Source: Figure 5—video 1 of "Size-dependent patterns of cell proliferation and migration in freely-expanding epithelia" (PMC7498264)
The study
The authors grow flat, single-layered sheets of MDCK-II dog kidney epithelial cells inside circular silicone stencils on collagen-coated plastic for about 18 h, remove the stencil so the tissue can spread freely, and follow growth, cell movement, cell density and cell cycle in tissues of different starting sizes.

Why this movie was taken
It follows cell-cycle state over whole tissues. Left, a small tissue (about 1.7 mm starting diameter); right, a large one (about 3.4 mm), with similar starting cell density. The cells stably express the two-colour FUCCI reporter: magenta (a red protein shown as magenta) marks G0-G1-S, called G1; green marks S-G2-M, called G2. Cells that have just divided do not fluoresce and look dark. Widefield fluorescence, 4X objective, stitched images, one every 60 min. Imaging began 30 min after stencil removal. The printed clock runs from 0 to 2760 min (46 h; the caption says 48 h). Scale bar 1 mm.

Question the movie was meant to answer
How is cell-cycle state distributed in space and time as the tissues expand, and does this depend on starting size?

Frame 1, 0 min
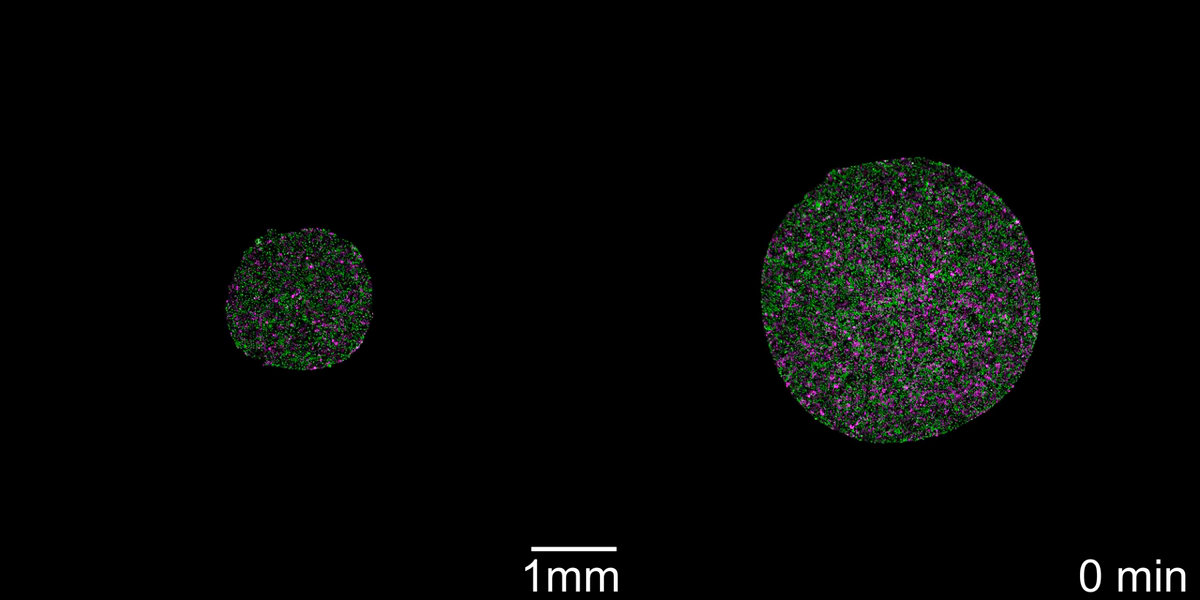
Each disc is a single-layered sheet of MDCK kidney epithelial cells, held together by cadherin junctions and anchored to collagen. In such sheets, cells at a free edge typically extend lamellipodia and pull on those behind, while crowding restrains cell-cycle entry, partly through lower YAP activity. Removing the stencil gives the rim open substrate, so the experiment asks whether space gained by spreading lets cells cycle, and where crowding still stops them. A smaller tissue has more edge per cell, so its interior may feel release sooner.

The FUCCI reporter reads this out in nuclei. In standard versions, a Cdt1 fragment builds up in G1 and is destroyed once S phase begins, and a geminin fragment builds up through S-G2-M until APC/C destroys it around mitotic exit. Just-divided cells carry neither.

Half an hour after release, both tissues are still cycling asynchronously: S-G2-M nuclei are abundant and intermixed with G1 nuclei from rim to centre, with no clear edge-to-centre zoning at either size. Dark gaps probably include newly divided cells, but also cytoplasm and dim nuclei. Both margins remain compact and largely stencil-shaped, so outward migration has barely begun, and neither sheet looks arrested by contact inhibition.

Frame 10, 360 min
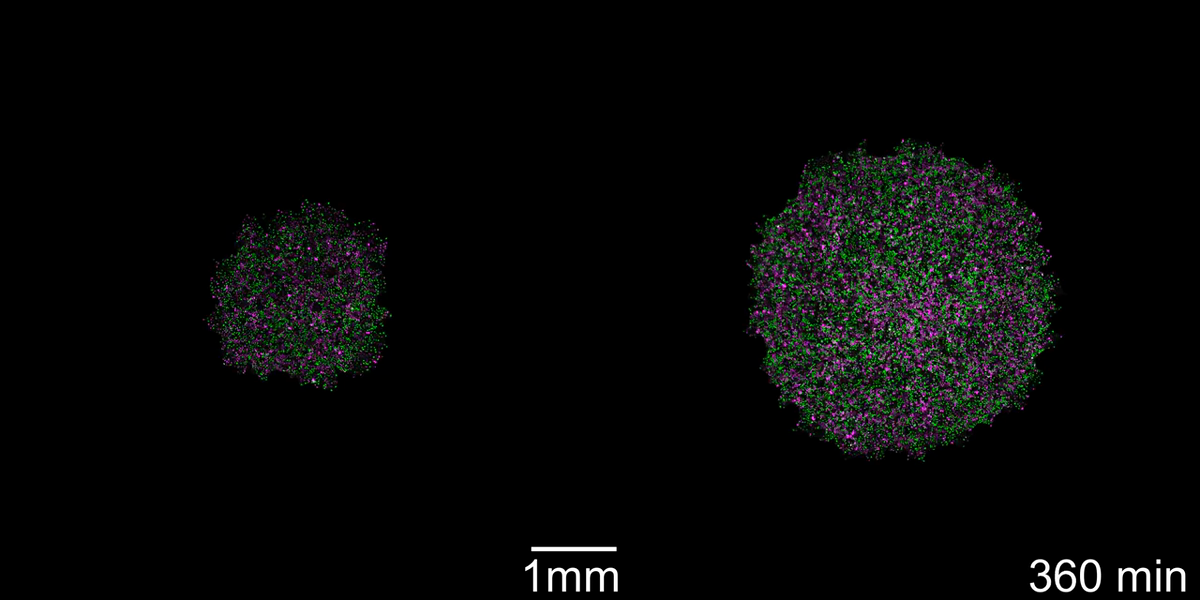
Cells at both rims have begun crawling onto the free collagen. The margins roughen within the first 1-2 h and then develop finger-like bulges, probably where leader cells with strong lamellipodia pull junction-linked followers behind them. The small sheet's front gains about 0.21 mm of radius and the large one's about 0.16 mm. The large rim is slower to start, but by 4-6 h both fronts move at about 36 µm/h, so established edge speed appears set locally by rim cells rather than by tissue size. The small tissue grows by about half, the large one by only about a fifth. Outward flow already reaches deep into the small sheet, spreading its inner half by about 30% in area, whereas the large sheet's interior spreads by less than 10%.

The extra space has not yet produced a wave of S-phase entry. Instead S-G2-M nuclei lose share to G1 nuclei, clearly in the small tissue (from about 70% to 60% of labelled spots) and only slightly in the large one, without an edge-to-centre pattern. Probably cells already in S-G2-M are dividing and their daughters are re-entering G1, with any response to spreading delayed by G1 length.

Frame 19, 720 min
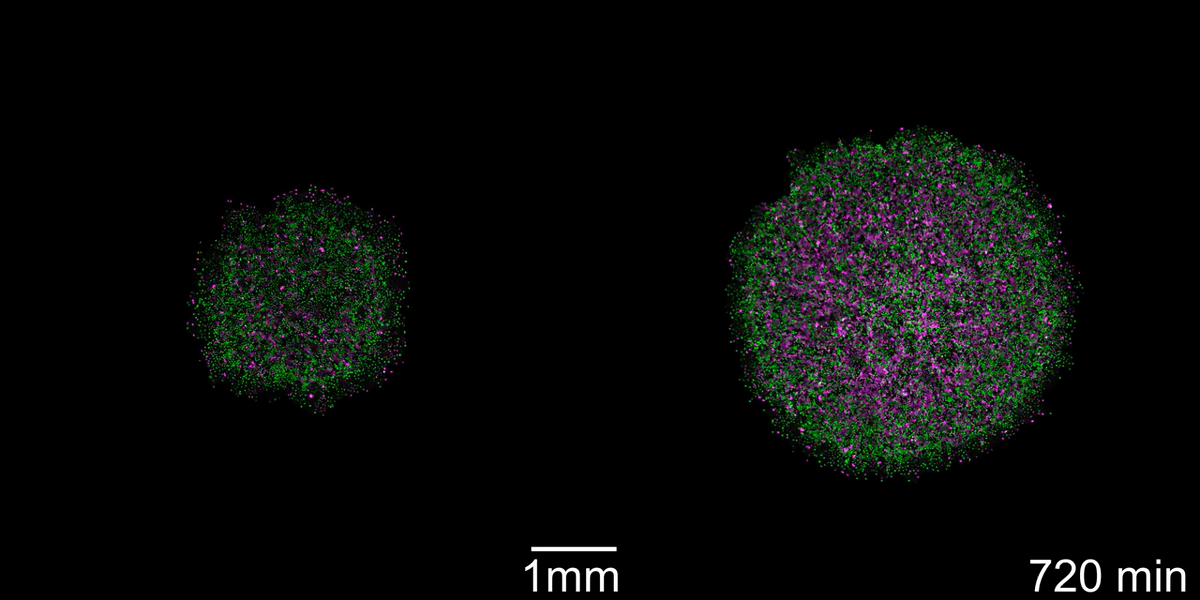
Cells in the newly decompressed regions are now entering S phase, which breaks the well-mixed pattern and supports the earlier idea of a delayed response to spreading. From about 540-600 min, S-G2-M nuclei increasingly dominate an outer band roughly 0.5 mm wide in the large tissue, while its interior keeps many bright G1 nuclei mixed with S-G2-M ones. In the small tissue S-G2-M nuclei come to prevail almost throughout, as expected if a band of similar depth covers most of its area. Flow now spreads the small sheet even near its centre, but weakens steeply toward the centre of the large one, matching where cells switch.

Both edges advance a little over 0.2 mm, enlarging the small sheet by about 45% and the large by about 25%, and the fronts stay as ragged as before, with finger-like bulges still present. Stretched, less crowded cells probably pass G1-S through YAP and ERK signalling, while crowded central cells linger in G1, accumulating Cdt1 reporter. A whole-dish trigger alone would not explain the zoning, but a longer G2 could contribute. Scattered G1 nuclei persist at the extreme rim, so edge cells do not all respond together. The small sheet's interior also begins a slow collective rotation, about 6 µm/h.

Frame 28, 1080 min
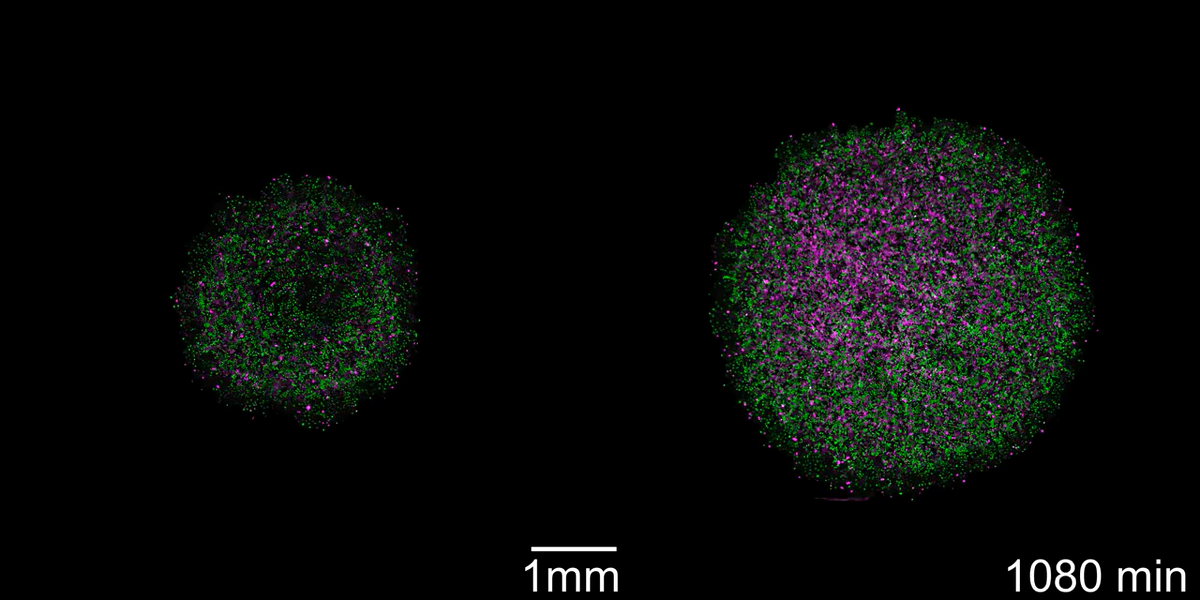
Cells deeper in the large sheet are now leaving G1, but on one side only. S-G2-M nuclei spread inward from the outer band and replace the G1-rich patch that lay below the centre at 720 min, while the half toward the notched rim stays G1-rich. Because the cells are moving outward while this domain grows inward, the change probably reflects G1 cells switching state in place. Decompression, or stretch passed through junctions, is a plausible trigger: the large sheet's interior spreads by about 15% in area in these 6 h. The remaining G1-rich core sits about 0.7 mm off-centre, so distance from the edge is not the only control. Uneven seeding density or internal flow could contribute.

In the small sheet, the interior now turns as a vortex, at up to about 12 µm/h, inside a rim that still migrates straight outward. G1 nuclei persist among S-G2-M nuclei in the outer ring but have almost gone from the centre, which emits little signal. Tissue now at the centre has spread more than 2.5-fold in area since release, so thin, well-spread cells partly explain the dimness, though dim reporter may add to it.

Both edges advance roughly 0.15-0.2 mm and begin to smooth, enlarging the small sheet by nearly 25% and the large by nearly 20%.

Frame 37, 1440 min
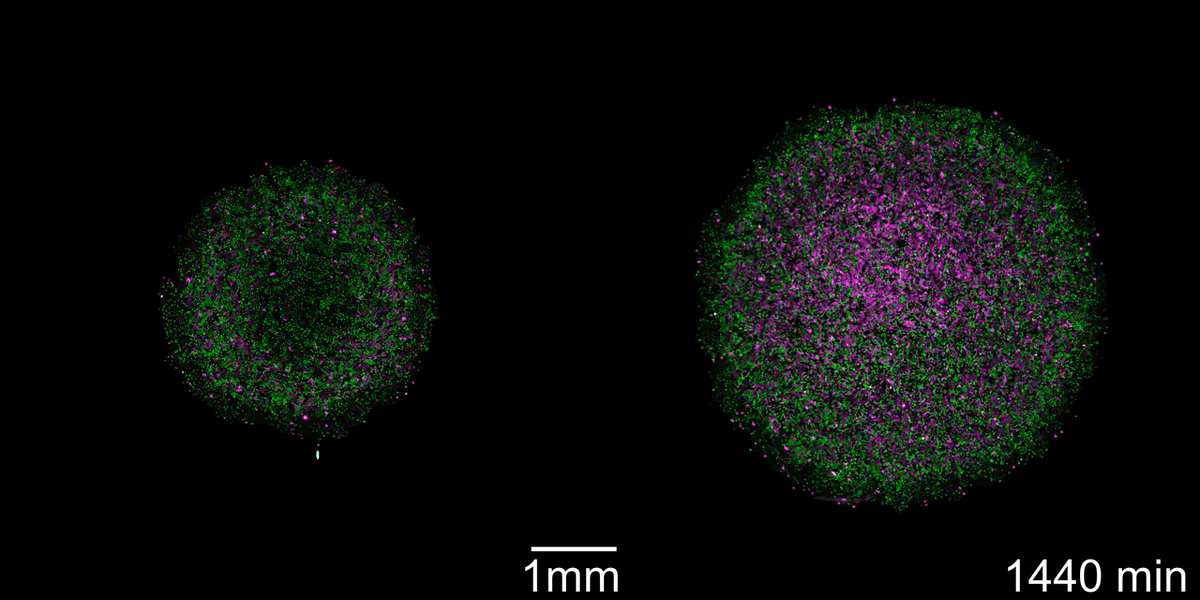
The large sheet keeps a G1-rich interior inside a cycling rim, and the inward spread of S-G2-M has not continued. S-G2-M nuclei form a clearer outer band all round, including on the formerly notched side. The strongest G1 patch still sits about 0.6 mm off-centre, toward the side that stayed G1-rich at 1080 min, so the pattern is not yet concentric. It fits the idea that crowding holds interior cells before S phase, but history or local density must add to distance from the edge. The opposite half, largely S-G2-M at 1080 min, is regaining G1 nuclei, probably as the earlier S-phase entrants divide and their daughters restart the cycle.

The small sheet still lacks a comparable G1 core. G1 nuclei mix with S-G2-M nuclei in its outer ring, while its centre holds many dim S-G2-M nuclei. Cells at the centre look larger and more widely spaced than those in the surrounding ring in phase-contrast images of the same tissue, so thin, spread cells explain part of the dark centre and weak reporter signal the rest. The vortex there strengthens to about 15 µm/h.

Both edges advance another 0.15-0.2 mm, enlarging the small sheet by about 22% and the large by about 16%. The large sheet's notch fills as its front rounds out.

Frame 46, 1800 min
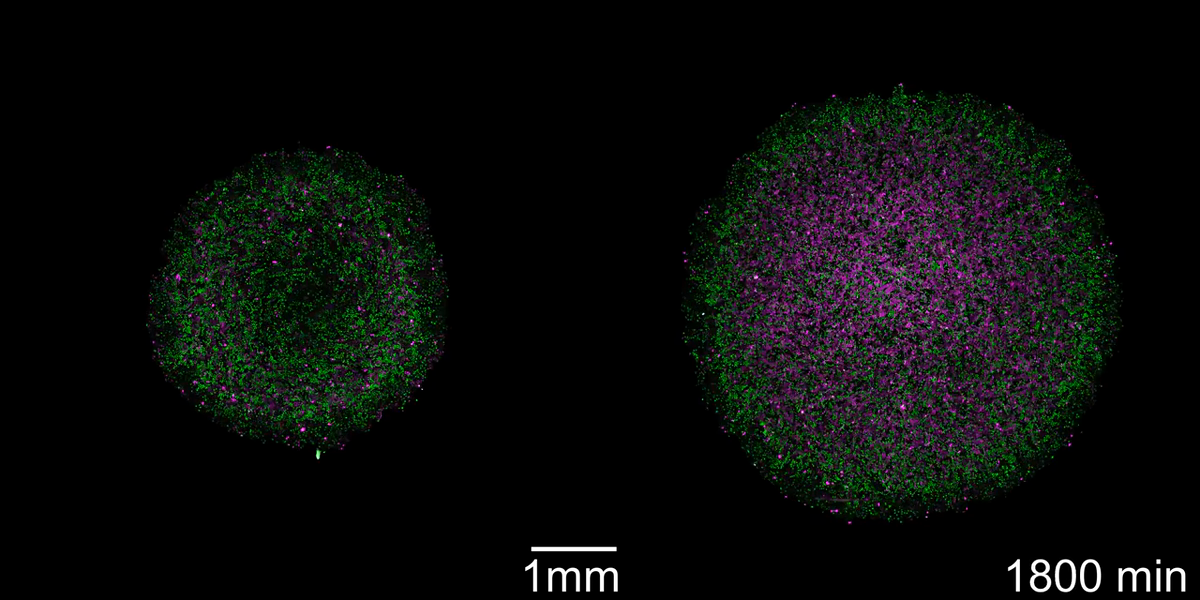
Interior cells of the large sheet are increasingly returning to G1 and staying there, while the rim keeps cycling. G1 nuclei now fill most of the interior, including the half that was still rich in S-G2-M nuclei at 1440 min, and S-G2-M nuclei dominate a nearly continuous outer band about 0.5-0.7 mm wide. Outward flow in the inner half has fallen to about 1-4 µm/h, so the interior has nearly stopped gaining area while its cells can still divide. The conversion is gradual, as expected if the earlier S-phase entrants divide and their crowded daughters delay the next S phase, probably through low YAP activity. FUCCI cannot yet distinguish arrest from a long G1. The core is becoming more even, though still strongest on the side where it began.

The small sheet, now about 3.6 mm across, slightly exceeds the large one's starting size yet has no G1 core: G1 nuclei stay mostly in its outer ring around a dim, S-G2-M-rich centre. That interior rotates at nearly 20 µm/h, while the large one shows no net rotation. Current diameter alone therefore does not set the pattern; local density and expansion history probably matter.

Both edges advance roughly 0.15 mm, enlarging the small sheet by about 20% and the large by about 13%.

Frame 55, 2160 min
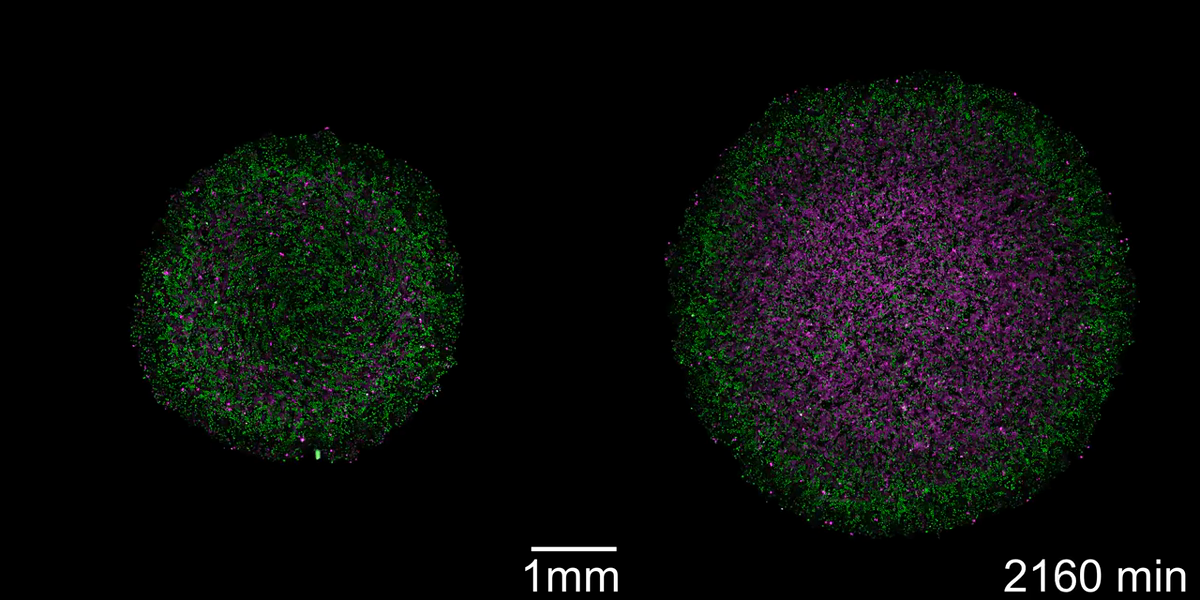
Crowded cells in the large sheet's interior are now mostly held in G1, while a rim about 0.6-0.8 mm deep still cycles. As the last interior S-G2-M nuclei thin out, the core becomes a more uniform, better-centred G1 domain about 4 mm across with a sharper border. Few core cells replace them by entering S phase, and G1 dominance has lasted about 12 h in parts of the interior. This strengthens the case for contact inhibition, though only single-cell tracks could show that individual cells have stopped. Low YAP activity remains a probable cause: in other cell lines, high density moves YAP/TAZ out of the nucleus [PMC6063886].

The small sheet still forms no such core. Its centre, still turning at nearly 20 µm/h, gains clearer S-G2-M nuclei, probably as cells accumulate geminin reporter on the way to division. S-G2-M nuclei have dominated there for about 18 h, so either S-G2 is long or cells pass G1 too quickly to build visible Cdt1 reporter. G1 nuclei now concentrate in a ring inside an S-G2-M-rich margin, suggesting regional differences in cycle timing rather than arrest.

Both edges advance nearly 0.2 mm, enlarging the small sheet by about 20% and the large by about 15%, so G1 retention in the core has not slowed the front.

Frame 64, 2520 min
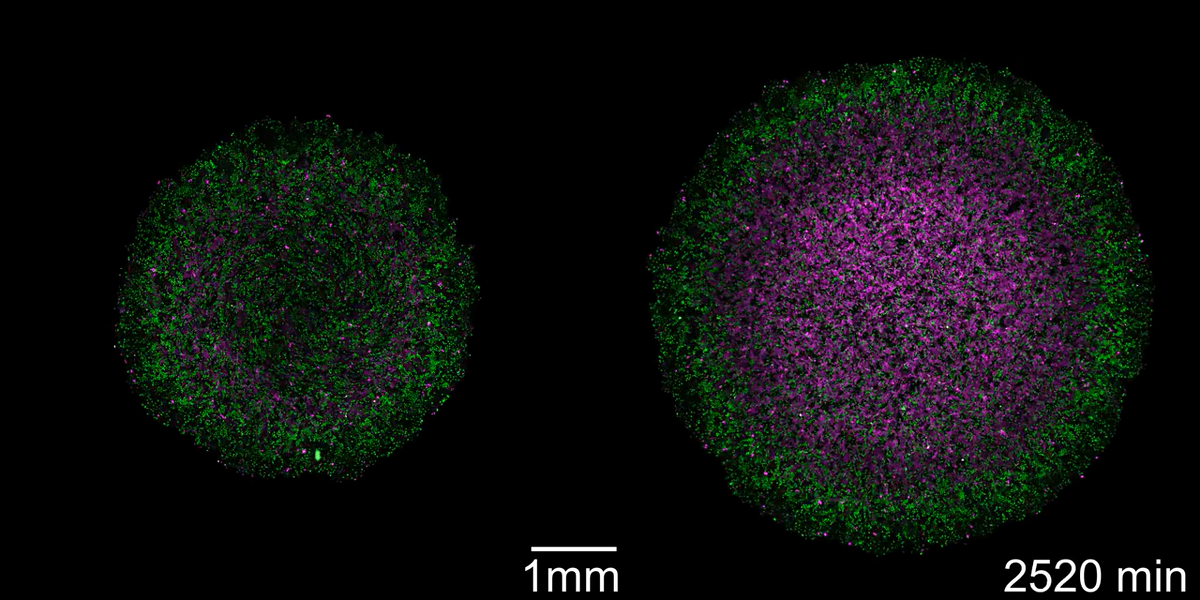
The large sheet's interior remains held in G1 while cells in an outer band about 0.8 mm deep keep cycling. The G1 core widens to roughly 4.4 mm while that band barely deepens, so the band travels with the moving front. Cells at the core's border drift outward at less than 10 µm/h while the border itself advances at about 25-30 µm/h, so the core grows by overtaking cells that fall behind the front. Those cells probably divide, and their daughters stay in G1 as their surroundings crowd. G1 nuclei at the core's border are dimmer than those farther in, as expected if Cdt1 reporter accumulates with time in G1. Scattered S-G2-M nuclei persist in the core, so the block is incomplete.

In the small sheet, central S-G2-M nuclei gradually lose signal, while G1 nuclei persist in the surrounding ring. Some central cells may therefore be dividing, as anticipated, leaving unlabelled daughters, although reporter dimming could contribute. The vortex also slows, to about 10-14 µm/h. No G1 core has formed.

Both edges advance nearly 0.2 mm, enlarging the small sheet by about 18% and the large by about 14%, so similar fronts surround interiors in very different cycle states.

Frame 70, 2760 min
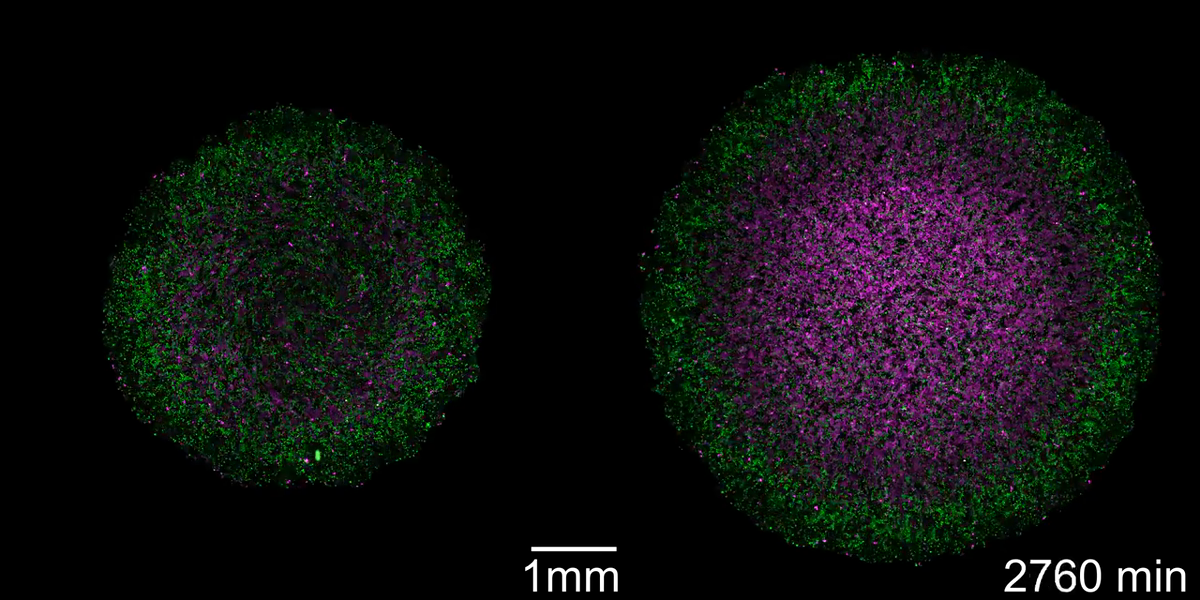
Cells in the large sheet's interior stay held in G1 while its rim keeps cycling, so the zoning persists to the end of the record. The core is now about 4.5 mm wide, with the dimmest G1 nuclei still at its border, and the S-G2-M-rich rim remains about 0.8 mm deep. Scattered S-G2-M nuclei in the core mark the block as incomplete.

In the small sheet, central S-G2-M nuclei thin further and dim G1 nuclei extend inward from the ring, leaving a mixed interior in which S-G2-M nuclei still outnumber G1 ones. This supports the guess that part of the central population divided and its daughters are now rebuilding Cdt1 reporter. The vortex has slowed to below 10 µm/h, as expected if the interior is becoming more crowded. Whether the daughters will pause there cannot be told.

In these 4 h each front advances about 0.12-0.13 mm. Over 46 h both gained about 1.4 mm of radius, enlarging the small sheet about 6.5-fold but the large one only about 3.3-fold. The flow carried this inward unequally: the small sheet's central tissue spread about fivefold, the large one's about 1.7-fold, with little gain after 1440 min. Similar edge migration thus relieved the small interior far more, probably explaining why only the large sheet formed a lasting G1 core.

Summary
Rim cells crawl onto free collagen and draw junction-linked neighbours outward. In such sheets, space and stretch favour S-phase entry, while crowding holds cells in G1, probably through YAP. At 0 min both tissues cycled asynchronously without zoning. Edges began advancing within 1-2 h, averaging about 30 µm/h in both sizes, and S-phase entry followed only after about 9-10 h. By 720 min S-G2-M nuclei dominated the large tissue's outer band and most of the small tissue. In the large tissue this domain spread inward on one side until about 1080 min, then G1 nuclei returned to the interior, probably as daughters of that wave, while outward flow there died away. From 1800 min a G1 core persisted inside a cycling rim. The small tissue's interior began to rotate by about 720 min, fastest near 1700-2100 min (nearly 20 µm/h), around an S-G2-M-rich centre. By 2760 min it was a dim, mixed interior inside an S-G2-M-rich margin. Each radius grew about 1.4 mm in 46 h, enlarging the small tissue about 6.5-fold and the large about 3.3-fold.

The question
The movie answers this partly, but its pattern is clear: cell-cycle state becomes zoned from edge to centre, and the zoning differs between sizes. Well-mixed tissues at 0 min become distinct by 720 min. At 1440, 2160 and 2760 min the large tissue holds an increasingly uniform G1 core, off-centre at first, inside an S-G2-M-rich rim, whereas the small tissue's interior stays S-G2-M-rich or mixed. Even when the small tissue passed the large one's starting diameter (before 1800 min), it had no such core. Tissue flow offers a reason: the small tissue's centre spread about fivefold in area, the large one's about 1.7-fold, mostly before 1440 min. With one tissue per size, and without cell counts or single-cell tracks, the movie cannot prove that size is the cause, that crowding is the mechanism, or that core cells are permanently arrested.

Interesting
1. The large tissue's cycling rim stays about 0.8 mm deep while the front advances (2160-2760 min), and its inner border overtakes slower-moving cells. A fixed length over which edge forces or low density act could set it. The depth is fairly certain, the cause is not. Test by mapping density, traction and YAP, and by blocking Rac1 or α-catenin.

2. The small tissue's centre stays dominated by S-G2-M nuclei from about 1080 min, brightens around 2160 min, then thins as dim G1 nuclei appear by 2760 min. Shared decompression may have aligned cycles, but about 18 h is long for one S-G2-M, so G1 may instead be too short to show. Confidence is moderate for the pattern and low for synchrony, since dimming could contribute. Test with single-cell tracking and EdU pulses.

3. The small tissue's interior rotates as one vortex while its rim moves straight outward; the large tissue shows no net rotation. The vortex strengthens as the centre spreads and slows as that spreading ends, so loosening of the centre may permit it. The rotation is certain, the cause and any effect of shear on cycling are not. Test by lowering E-cadherin or blocking division, and compare cycling in rotating and non-rotating tissues.

